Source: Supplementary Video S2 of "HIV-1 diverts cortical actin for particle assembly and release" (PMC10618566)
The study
The authors ask what part cortical actin plays in HIV-1 assembly and release, using infected T lymphocytes and cell-free model membranes made of supported lipid bilayers, to which purified Gag, the main viral structural protein, is added.

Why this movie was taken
It belongs to the cell-free part; there are no cells in it. The bilayer lies flat on glass and is made of Egg-PC, Brain-PS and about 2% PI(4,5)P2, the lipid that Gag binds. Green is recombinant HIV-1 Gag labelled with Alexa Fluor 488; the lipid is not shown here (companion videos show PI(4,5)P2 in red and the merge). The text cites the videos with experiments using 250 nM Gag; actin is not mentioned for this movie, so it is probably a bilayer without actin, but this is not stated. One panel, 313 frames, 206 by 170 pixels. Frame interval, total time and scale are not given, nor is the exact moment of Gag addition. In the last frame the lower half is black, probably an unfinished scan.

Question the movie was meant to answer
How is labelled Gag distributed on the membrane, and does that change over time?

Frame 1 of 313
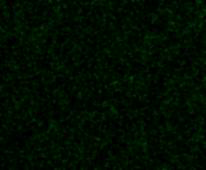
The system is a minimal version of HIV-1 assembly: a fluid lipid bilayer on glass, standing in for the inner face of the plasma membrane, and purified Gag that can bind it from solution. In other work, a basic patch on Gag's matrix domain is drawn to acidic lipids such as PS and recognises the PI(4,5)P2 headgroup. In cells an N-terminal myristate adds a hydrophobic anchor, but the caption of the two-colour version of this recording calls the protein myr(-)Gag, so binding here probably rests on matrix–lipid charge, nucleocapsid and multimerisation. Bound Gag can then diffuse and join neighbours through its capsid domain, and RNA bound by nucleocapsid can help. Gag without myristate still gathers PI(4,5)P2 into clusters on model membranes (PMC5180241). With no cell present, the experiment probes what Gag and lipid do by themselves: whether Gag spreads evenly or concentrates in assemblies, and whether that changes.

At this moment the membrane carries little or no detectable Gag. The Alexa 488 signal is barely above black, and brightening reveals only fine grain without distinct clusters; at this gain, noise and compression could produce the same speckle, so I would not call the specks Gag oligomers. Either Gag has not yet been added or has only begun to bind; sparse monomers below detection remain possible.

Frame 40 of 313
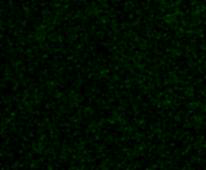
Gag has still not accumulated on the membrane to a detectable level: through frame 40 the Alexa 488 signal stays barely above black, with no overall rise. The grain rearranges from one frame to the next and no speck holds its place. An immobile Gag assembly should persist at one spot and brighten as more molecules join, so nothing here behaves like a growing cluster; fast-diffusing monomers or small oligomers could still be hidden in the noise.

The signal collapses over most of the field at frame 37 and is back at its former level at 38. The labelled PI(4,5)P2 in the companion recording dips at the same moment, so this is a brief interruption of imaging, perhaps from handling the sample, and not a change in Gag.

The otherwise flat baseline argues against rapid binding already being under way, though it cannot separate a bilayer that has not yet received Gag from one where the protein is only beginning to arrive. It still serves as a useful baseline: there are no pre-existing Gag aggregates, and the companion lipid signal is high and roughly even, so persistent bright spots appearing later would be more readily attributed to Gag arriving or assembling there.

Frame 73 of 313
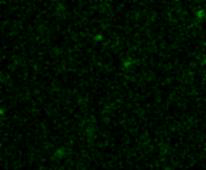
Labelled Gag has begun to reach the membrane in concentrated form. Two faint spots can be made out at frame 71, and by 73 about half a dozen compact Alexa 488 spots stand clearly above the grain. None was distinct at frame 67, and the signal between them has risen only by about a tenth. Gag is therefore showing up at a few scattered sites rather than as an even film. Each spot probably holds many Gag molecules, whereas sparse monomers between them would still be lost in the noise.

Two routes could give this pattern. Gag may bind PI(4,5)P2 and PS as monomers or small oligomers, then nucleate through capsid contacts and RNA. Alternatively, multimers formed in solution may land ready-made. The sudden appearance fits landing, but fast growth is not excluded. Whether the spots stay put and brighten will show if they are anchored assemblies or particles drifting past.

The signal dropped out at frame 49 and again around 55–58, with nearly the same dim baseline on either side. The companion lipid signal dips in the same frames, so these were interruptions of imaging, perhaps during Gag addition, rather than unbinding.

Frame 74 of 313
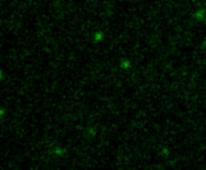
The Gag spots are behaving like assemblies held at the membrane. All the clear ones from the last frame are still in place, within about their own width, whereas particles drifting through buffer would probably have scattered or left focus. This favours attachment, probably through matrix contacts with PI(4,5)P2 and PS. A multimer has many such contacts and should diffuse slowly and rarely let go, but one interval of unknown length is only a short test.

Several spots also look brighter and more compact, and another distinct one stands out near the lower right, where there was at most a faint hint before. Gag joining existing clusters could explain the brightening, but because several sharpened together, a focus or compression change is an equally good reading. The membrane between spots has not clearly brightened, so detectable Gag remains confined to a few sites. Landing of ready-made multimers and rapid local nucleation both remain possible.

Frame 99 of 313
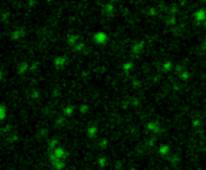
Gag is now both seeding new assemblies and enlarging old ones. The handful of sites has become roughly thirty to forty, appearing at staggered times. Most of the early ones have held position and several have brightened, so the oldest are generally the brightest. Others lag: the central-right assembly fluctuates with little net gain, and one at the left edge stays dim. Such uneven, staggered changes make refocusing a poor explanation for the overall rise.

Several newcomers start barely above the noise and strengthen in place over many frames. That weakens my earlier leaning toward ready-made large multimers: small seeds, formed on the bilayer or landed from solution, probably grow by capturing more Gag through capsid contacts and any RNA present. The membrane between them has also brightened, by about two-fifths over its starting level. That is dim at any one place but, summed over the area, accounts for a large part of the added signal. Gag is therefore probably present in a thin dispersed form too, on the membrane or just above it, from which assemblies could be fed.

Near the lower left, new assemblies crowd an established one. Local PI(4,5)P2 could favour this, since labelled lipid in the companion recording is already brighter at most Gag sites, but chance or a membrane irregularity would also do.

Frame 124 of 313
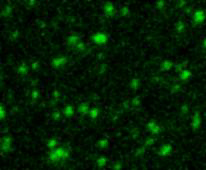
Gag assemblies are still growing and new ones are still appearing, but the membrane-bound population is now clearly dynamic. Sites faint at frame 99 have strengthened, including one in the central-right membrane, while the top-centre and right-edge assemblies stay in place and the crowded lower-left group has filled into a broader patch, by local recruitment or coalescence. The number of distinct assemblies levels off at about fifty from frame 116, so later gain goes mainly into existing ones.

One established assembly below the centre held still until about frame 111, then moved as a compact body over several of its own widths, ending beside a neighbouring pair without visibly merging. It probably slid over the fluid bilayer, its matrix–lipid contacts exchanging as it went; release and rebinding nearby is less likely, since it can be followed along the way.

Two others vanished: the fluctuating central-right one between frames 104 and 105, at undiminished brightness just before, and a dimmer one above it after 117. They may have detached, dispersed or diffused away, so I earlier overstated how firmly multimers are held. The signal between assemblies is still dim but more than half again above its starting level. Clusters hold only about half of the added Gag signal; the rest is spread thinly over the membrane or just above it.

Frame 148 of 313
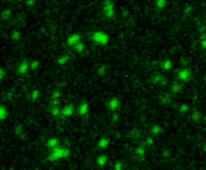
Gag assemblies have shifted from mainly accumulating to turning over, with some growing while other well-built ones are lost. The bright assembly near the upper-right edge held full brightness through frame 130 and was gone at 131; the bright lower-right one fell to a trace between 143 and 145, and one member of the pair beside it faded by 148. Size therefore does not guarantee retention, which tempers my view that multimers rarely let go. Loss within one interval looks like a whole assembly leaving, by detachment or a slide elsewhere, even out of view near the edge, more than gradual disassembly. Bleaching or defocus fits poorly, because the upper-left pair gained about two-fifths over the same interval and the bright right-hand assembly also strengthened.

The mobile assembly below the centre briefly pressed against its neighbour around frame 128, then separated and wandered several widths away. Contact alone thus did not fuse them; fluid-bilayer diffusion fits this back-and-forth path. Several stationary neighbours presumably have stronger or additional anchorage, perhaps to bilayer irregularities. The diffuse signal between assemblies keeps creeping up while their number stays level. Dispersed Gag is still arriving, and any Gag released from lost assemblies could not be told apart from it.

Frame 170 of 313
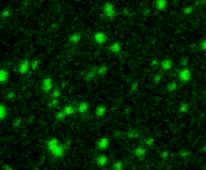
Gag assemblies keep exchanging and moving, with gains and losses roughly balanced. The broad bright assembly near the upper centre separated at frame 150 into a fixed body and a mobile one, which nearly touched its partner again around 159 before wandering off. It was therefore probably two assemblies too close to resolve. The crowded lower-left group lost its outer member in the same interval, 149 to 150, leaving two clear bodies, so its earlier filling was at least partly separate neighbours. The roaming assembly below the centre also turned back toward its neighbours, a meandering path that fits diffusion on the fluid bilayer better than directed transport.

In the upper-left pair, one member was lost by 162 and the other dimmed at 170; detachment, dispersal or sliding apart could each explain this. An assembly at the left centre that had stayed in place through 166 left its site at 167, and a similarly bright one stands a few widths away by 170; it probably moved, though landing is possible. Many others, including the bright right-hand one, held position. This side-by-side behaviour suggests unequal anchorage. The diffuse signal between assemblies, now nearly twice its starting level, has almost stopped rising.

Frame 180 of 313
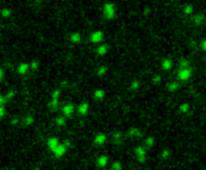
Gag assemblies are still being rearranged by movement and loss, with little sign of further growth. The mobile assembly near the upper centre slid leftward, passed close to a dim stationary one around frame 178 without merging, and by 180 lay just below its former partner. The roaming assembly below the centre moved away from its neighbours again. These independent changes of direction fit diffusion on a fluid bilayer rather than flow carrying everything together.

The bright left-centre assembly proved short-lived there: it overlapped the dim pair beside it at 172, but by 173 only the dim signal remained, so contact did not capture it. A spot near its old position at 175 may be the same body returning or another arrival, and it too was gone by 177. A bright assembly at the top edge, right of centre, disappeared between 173 and 174 after showing no decline, by detachment or by leaving view.

The lower-left group and the bright right-hand assembly stayed put, so mobile and held populations coexist. Encounters alone evidently do not ensure coalescence, probably because lasting capsid contacts fail to form.

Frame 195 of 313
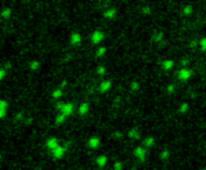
Gag assemblies continue to turn over and wander, with no clear net growth. The most telling loss is an assembly at the left centre that had stayed at one site since at least frame 99 and grown there steadily: it is at full brightness at 183 and gone at 184, while its dimmer neighbour remains. Leaving whole in one interval, it more likely detached or broke free and slid off than dissolved gradually, so a long stay and continued recruitment do not secure an assembly.

The top-centre assembly resolves into two bodies around frame 184. The outer one hugs the field edge through 194 and is missing at 195, so it probably slid out of view. The assembly below the centre drifts upward in a back-and-forth path, while a lower one shifts right, then back past its starting point. Opposed, reversing paths again favour diffusion over flow.

The lower-left group blurs together at 185, then shows two bodies again. Close contact has therefore not visibly fused them, making crowding and recruitment likelier than full coalescence in its earlier filling. It and the bright right-hand assembly remain held. The diffuse signal between assemblies is flat at about twice its starting level.

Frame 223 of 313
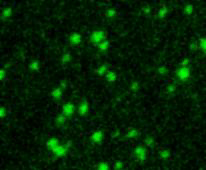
Gag assemblies still collide without coalescing while their population turns over. The roaming assembly below the centre slid up to a dim stationary neighbour by frame 200, overlapped it at 204, then moved off as a separate body by 209; it is beside that neighbour again at 223. The upper-centre mobile assembly has likewise returned to touch its bright former partner. Repeated returns could be chance diffusion or weak attraction, but neither encounter has visibly produced a lasting union.

An assembly on the lower right side, steady until then, was lost between 204 and 205, and the left-edge patch shrank early. A bright body left of the central pair appeared at 209 and had faded by 211, as expected for brief landing or fast sliding.

Assembly has not stopped entirely: a faint site below the upper-left bright assembly has persisted from about 200 and is somewhat stronger at 223, a possible seed. The held right-hand assembly looks rounder and broader and has gained roughly a tenth in its core, so it may be recruiting Gag, though unresolved neighbours could contribute. The diffuse signal between assemblies stays flat, so distinct assemblies grow or shrink against a steady dispersed pool.

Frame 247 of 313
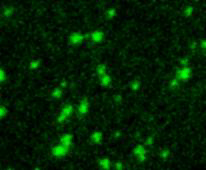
Gag assemblies continue to be lost and rearranged, but the encounters now hint at weak attraction. The roaming assembly near the centre stays within a few widths of its dim stationary neighbour throughout: it overlaps it around frames 228–229, stands on its upper side at 231, overlaps again around 233–235 and at 239, separates between these contacts and lies just below it at 247. That lingering, without lasting fusion, favours loose capsid or RNA contacts, or a shared patch of favourable lipid, somewhat more than chance diffusion.

One lower-left assembly has also become mobile, detaching visibly from its partner by 231 and moving around it to the opposite shoulder by 247. I called this group held, so anchorage is evidently reversible.

The upper-centre mobile assembly is at full brightness at 226 and gone at 227, and a bright body near the upper right at 223 proved a one-frame visitor. The faint site below the upper-left assembly is also lost at about 227, after more than 25 frames in place. A dim assembly closes on the bright right-hand one by 243, although capture is unproven. Losses outnumber arrivals: distinct assemblies are down by about a quarter from their peak, and the survivors are on average brighter. The diffuse signal between them stays flat.

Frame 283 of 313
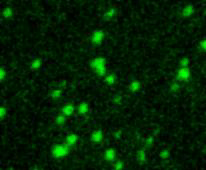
Even a large, long-held Gag assembly can come loose and travel. The bright body left of the upper-centre assembly keeps its place through frame 274, is shifted by a body width or more at 275, and is only a broad haze at 276. At 277 an equally bright compact body lies several widths below; it drifts on, blurs to haze again at 281, and at 283 a broad bright body abuts the dim central assembly. This is probably one assembly hopping after its anchorage failed, since its site and each later stop empty in turn. The hazy frames suggest it moved fast during the scan or lifted partly out of focus, so loose or interrupted contact with the membrane is as likely as smooth sliding. In the companion recording labelled PI(4,5)P2 is bright at its compact stops (277, 278, 283), so it seems to carry lipid with it. Whether it will fuse with its new neighbour is unresolved.

The roaming central assembly stays beside that same neighbour, strengthening the case for weak attraction. The dim bodies beside the bright right-hand assembly also remain distinct, so proximity still has not become fusion. The lower-left mobile member draws away from its partner.

The lower-right group's brighter member dims abruptly at 255, and visitors near the upper-left corner come and go by 268. Turnover continues without net growth.

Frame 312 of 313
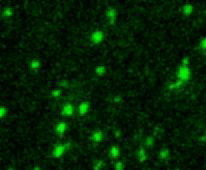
The Gag population ends in turnover rather than coalescence: encounters still bring assemblies together, but none visibly becomes a lasting union. The large body that had moved against the dim central assembly is already coming away at frame 284, stands alone several widths to its upper left at 285–286, and is not seen as a compact body there afterwards; only haze passes nearby at 288. The neighbour remains, so this contact lasted only a frame or two. The roaming assembly, or the similar one from its right, touches the same neighbour around 293–297, draws away by 302–307, is still bright at 308 and is gone at 310. Any attraction is therefore weak and reversible; detachment or a fast slide could explain the final loss.

The lower-left mobile member moves well clear of its partner by 312, while a small body beside the pair above is lost at about 301. Bright visitors near the left edge (295–296) and the top (302) vanish within a frame or two. The bright right-hand assembly now seems linked to its lower neighbour, but one frame cannot establish merging.

Overall, Gag ends as about a third fewer distinct assemblies than at the peak, brighter on average, above a diffuse signal that has settled at about twice its starting level.

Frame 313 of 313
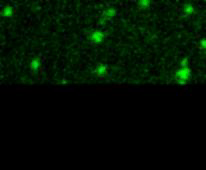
Gag assemblies keep the same mixture of held and mobile behaviour to the end. In the part of the membrane still recorded, the bright upper-centre, upper-left, left and central assemblies stay in place, as do those at the upper right and right edge. A bright body appears at the top edge within one interval, so it probably slid in from outside the field or landed preformed; growth from a seed would have to be very fast. The small body touching the top-centre assembly now seems to lie on its lower-left side, again suggesting loose contact.

The bright right-hand assembly keeps its small upper companion, but its lower link falls at the cut-off, so merging stays unresolved. The blank lower half is an unfinished scan, not Gag release.

The membrane between assemblies is dim beside them, so Gag is still most concentrated at discrete sites. This channel cannot say whether PI(4,5)P2 gathers there, but in the companion lipid recording most Gag assemblies sit on brighter PI(4,5)P2 just before the scan stops.

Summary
Purified Gag, probably lacking its myristate, meets a fluid bilayer containing PS and PI(4,5)P2. In other work, its matrix domain binds these lipids, while capsid contacts and RNA link bound molecules into multimers. The membrane carried no detectable Gag clusters until frame 71; three short signal losses (37, 49, 55–58) were imaging interruptions. Gag became distinct at about half a dozen sites by 73, thirty to forty by 99 and about fifty by 116; many seeds strengthened in place, probably by recruiting more Gag. Diffuse signal between them also roughly doubled by about 170 and then stayed nearly flat. From about frame 111, some assemblies moved as compact bodies, on reversing, independent paths that fit diffusion better than flow. Distinct assemblies then fell to about thirty-three, while the survivors grew brighter on average. Even large assemblies, held for over a hundred frames, could leave: one was lost between 183 and 184, another broke from its site at 275. Encounters, including repeated ones near the centre (200–302), produced no visible lasting fusion. Some assemblies stayed held to the end. Frame 313 is partly unscanned.

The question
Gag is distributed unevenly, and this changes with time. The movie answers clearly at this level: clusters are absent before 71, multiply and brighten to about 116–148, then move and turn over, becoming fewer but brighter. They are not the whole story. The diffuse signal is dim at any point, but covers the whole field and makes up about half or more of the added fluorescence later on; it could be thinly bound Gag or unbound Gag just above the bilayer.

It answers only partly how this arises. Nucleation on the membrane and landing of preformed multimers both remain possible, and rates cannot be given without a time scale. PI(4,5)P2 cannot be judged in this channel, but the companion lipid recording of the same field shows it even at first and then brighter at most Gag sites. Its overall signal is steady until Gag appears and then falls by about 70%, which points to Gag more than bleaching; Gag-induced quenching of labelled PI(4,5)P2 is known from other supported bilayers (PMC5180241). Any role of actin cannot be judged here.

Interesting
First, held and mobile assemblies coexist, and a held one can later move (275–286), apparently carrying PI(4,5)P2 with it. Anchorage may depend on local bilayer defects or lipid patches rather than size alone. The behaviour is fairly sure, the cause a guess. Single-particle tracking with FRAP of labelled lipid, on bilayers with varied PI(4,5)P2 or cushioned from the glass, would test it.

Second, assemblies touch repeatedly without fusing (128, 204, 233–239, 293–297). Their lattices may have closed or mismatched edges, with only weak RNA or capsid attraction. Non-fusion is moderately sure at this resolution; attraction is tentative. Two-colour Gag, capsid-interface mutants and RNase treatment could test both.

Third, bright assemblies often vanish within one interval without fading first (130–131, 173–174, 183–184, 226–227). This could mean whole-multimer detachment, though fast sliding is possible; the hazy images of one loosened assembly (276, 281, 288) lean toward partial lift-off or very fast motion. Weak anchorage without myristate could contribute. Faster TIRF imaging, Gag washout and a comparison with myristoylated Gag would separate these.

